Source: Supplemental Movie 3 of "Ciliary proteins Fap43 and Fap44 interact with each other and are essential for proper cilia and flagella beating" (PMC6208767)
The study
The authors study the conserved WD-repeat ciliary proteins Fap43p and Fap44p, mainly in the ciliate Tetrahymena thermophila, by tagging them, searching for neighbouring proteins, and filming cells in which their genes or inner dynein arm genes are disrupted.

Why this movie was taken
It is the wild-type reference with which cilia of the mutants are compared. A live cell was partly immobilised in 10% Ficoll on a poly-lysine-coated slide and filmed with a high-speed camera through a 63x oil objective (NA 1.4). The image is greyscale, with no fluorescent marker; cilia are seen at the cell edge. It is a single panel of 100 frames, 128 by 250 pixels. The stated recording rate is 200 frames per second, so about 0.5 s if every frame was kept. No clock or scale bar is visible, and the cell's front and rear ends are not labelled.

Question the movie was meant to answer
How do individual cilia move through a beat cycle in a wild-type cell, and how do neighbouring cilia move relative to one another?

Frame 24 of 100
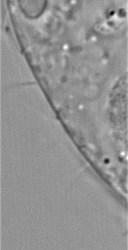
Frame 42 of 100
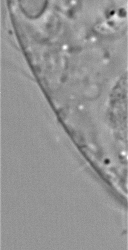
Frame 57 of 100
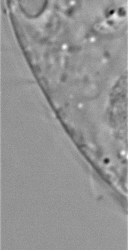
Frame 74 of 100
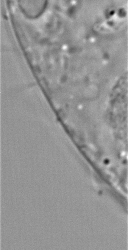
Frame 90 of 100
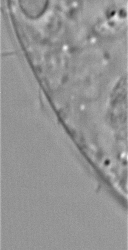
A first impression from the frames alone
Beat-to-beat variation is concentrated in the low return, while stroke plus fold takes a nearly constant time. Frames show: from the dark mark at the base (fold complete) to the clearly trailing shaft takes roughly 8-9 frames (12 to 20-21), 5 (32 to 37), 8 (46 to 54), 8 (63 to 71) and 11 (83 to 94). The matching beats last about 20, 15, 18, 18 and 23 frames. The remainder, stroke plus fold, stays near 10-12 frames. In the longest beat the cilium is still low and strongly trailing in frames 88-91, then goes from trailing to near perpendicular between frames 94 and 97, much as it did between 71 and 74. Inference: the timing of the next power stroke may be gated by a variable return or waiting step, with the stroke itself stereotyped. The notes record variable beats but do not say where in the cycle the variation lies. Sampling every 2-3 frames leaves an error of about 2 frames on each value.

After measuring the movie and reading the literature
One cilium's beat varies mainly before its stroke
In one of three traced cilia on a Tetrahymena cell, beats of different length differed mostly in the low return just before the next power stroke, while stroke and fold took nearly the same time; a second cilium agreed in part and the third did not show it.

What could not be shown comes first. The finding is clear in 1 of 3 traced cilia, over 5 beats of one cell. It could not be tested in any of the three other movies opened, and nothing here tests a cause.

A ciliate cilium beats in two parts: a stiff power stroke, then a bent return close to the surface. The first reader suggested that one cilium's beats differ in length mainly because the return differs. I traced that cilium and two neighbours in all 100 frames.

For the named cilium the observation holds. Its five periods were 20.3, 15.0, 17.6, 17.7 and 22.0 frames. From perpendicular through stroke to the dark mark of the fold took 10.0 to 11.4 frames every time. From the fold to the next 45-degree rise took 6.9, 2.5, 5.0, 5.6 and 8.3 frames. This low interval is 31% of the beat but carries 80% of the variation. Equal stretching of all phases is unlikely (p=0.0004 to 0.044, depending on assumed landmark error, and optimistic because the cilium was preselected). Comparison of image patches without landmarks agrees on the main location, with about one frame of extra delay at stroke end. A steady stage vibration shows that frames were not lost unevenly, and the cilium is seen lying low for longer in its longest beat.

The neighbours limit the claim. The upper one had one long beat in four; most extra time by landmarks was in the same interval, but patch comparison puts about two frames early in the stroke. The lower one varied little, and what variation it had fell more in stroke plus fold. Together, without the first cilium, they do not reject equal stretching (p=0.07 to 0.23).

The proposed gate is inference. Coupling to the upper neighbour is at least as plausible: that neighbour was ahead, had a long beat while this cilium had its shortest, and the two were nearly in step for three strokes. But this is one episode, and they separated again. A path out of the focal plane is also possible.

The two waveform figures of the source paper, Fig. 2 and Fig. S5, show single beats without times, and the passages read give no beat-to-beat timing. The nearest work is on Chlamydomonas, where noise depends on beat phase and synchrony is strongest in the power stroke. A three-dimensional study in Tetrahymena saw no clear rest, which counts against a true wait. What remains is a small new case of a known kind.

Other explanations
1. Neighbour coupling shifts the low phase (about 40%; can act together with the main explanation). For: Z led A by about 6 frames near frame 16-22, then Z made a long beat (21.3) and A a short one (15.0), and they were nearly in step for three strokes (37.5, 55, 72). Against: one such episode only; they separated again by 5.7 frames, and A drifted about 10 frames behind B.
2. Longer out-of-plane path rather than a wait (about 25%). For: the paper says recovery uses a different plane. Against: low, slowly moving shaft in frames 86-90. One focal plane cannot decide.
3. Disturbance of this cilium by partial adhesion or Ficoll (about 15%). Not testable here.
4. Equal stretching of all phases (about 5% for A; not excluded for B). Against in A: p=0.0004 to 0.044.
5. Focus, frame loss or registration error (about 3%). Against: checks.

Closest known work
Nearest: PMC7616081 (opened in passages), Chlamydomonas: beat periods fluctuate, and waveform noise is least in recovery and greatest at transitions between strokes. Same: variability depends on phase. Differs: shape noise, not duration; other organism.
PMC3973360 (opened in passages), Chlamydomonas: the two flagella are best synchronised in the power stroke and least at the transition to recovery. Differs: compares two flagella, and the weak point is the other transition.
PMC12517402 (opened in passages), Tetrahymena: fast and slow strokes with no clear rest; speed and frequency proportional across 20 cilia. This speaks against a true wait, though it compares cilia rather than successive beats. It cites Ueno 2012 (tracheal rest phase) and Soh 2022 (stroke durations), neither opened.
PMC6197291 (opened in passages): tracheal cilia slow in viscous medium with little change in path; no timing partition in the passages read.
PMC11312401 (abstract only): pH changes effective-stroke velocity of tracheal cilia.
Left as new: successive-beat partition of timing in one Tetrahymena cilium. Older work on rest phases in tracheal cilia and comb plates is recalled only.

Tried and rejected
Frame loss, by vibration phase: rejected. Focus-only reappearance: rejected for A. Equal stretching: rejected for A, not for B. A's stroke tied to B's stroke: no fixed relation between B's 90 deg times (19.1, 36.4, 53.0, 68.6, 84.6) and A's 45 deg times (20.2, 35.8, 53.0, 70.7, 92.6). Timing in MOESM32: dropped as inconsistent. Seven literature searches found no closer paper. Not run: a formal test of coupling, since one episode cannot support it.

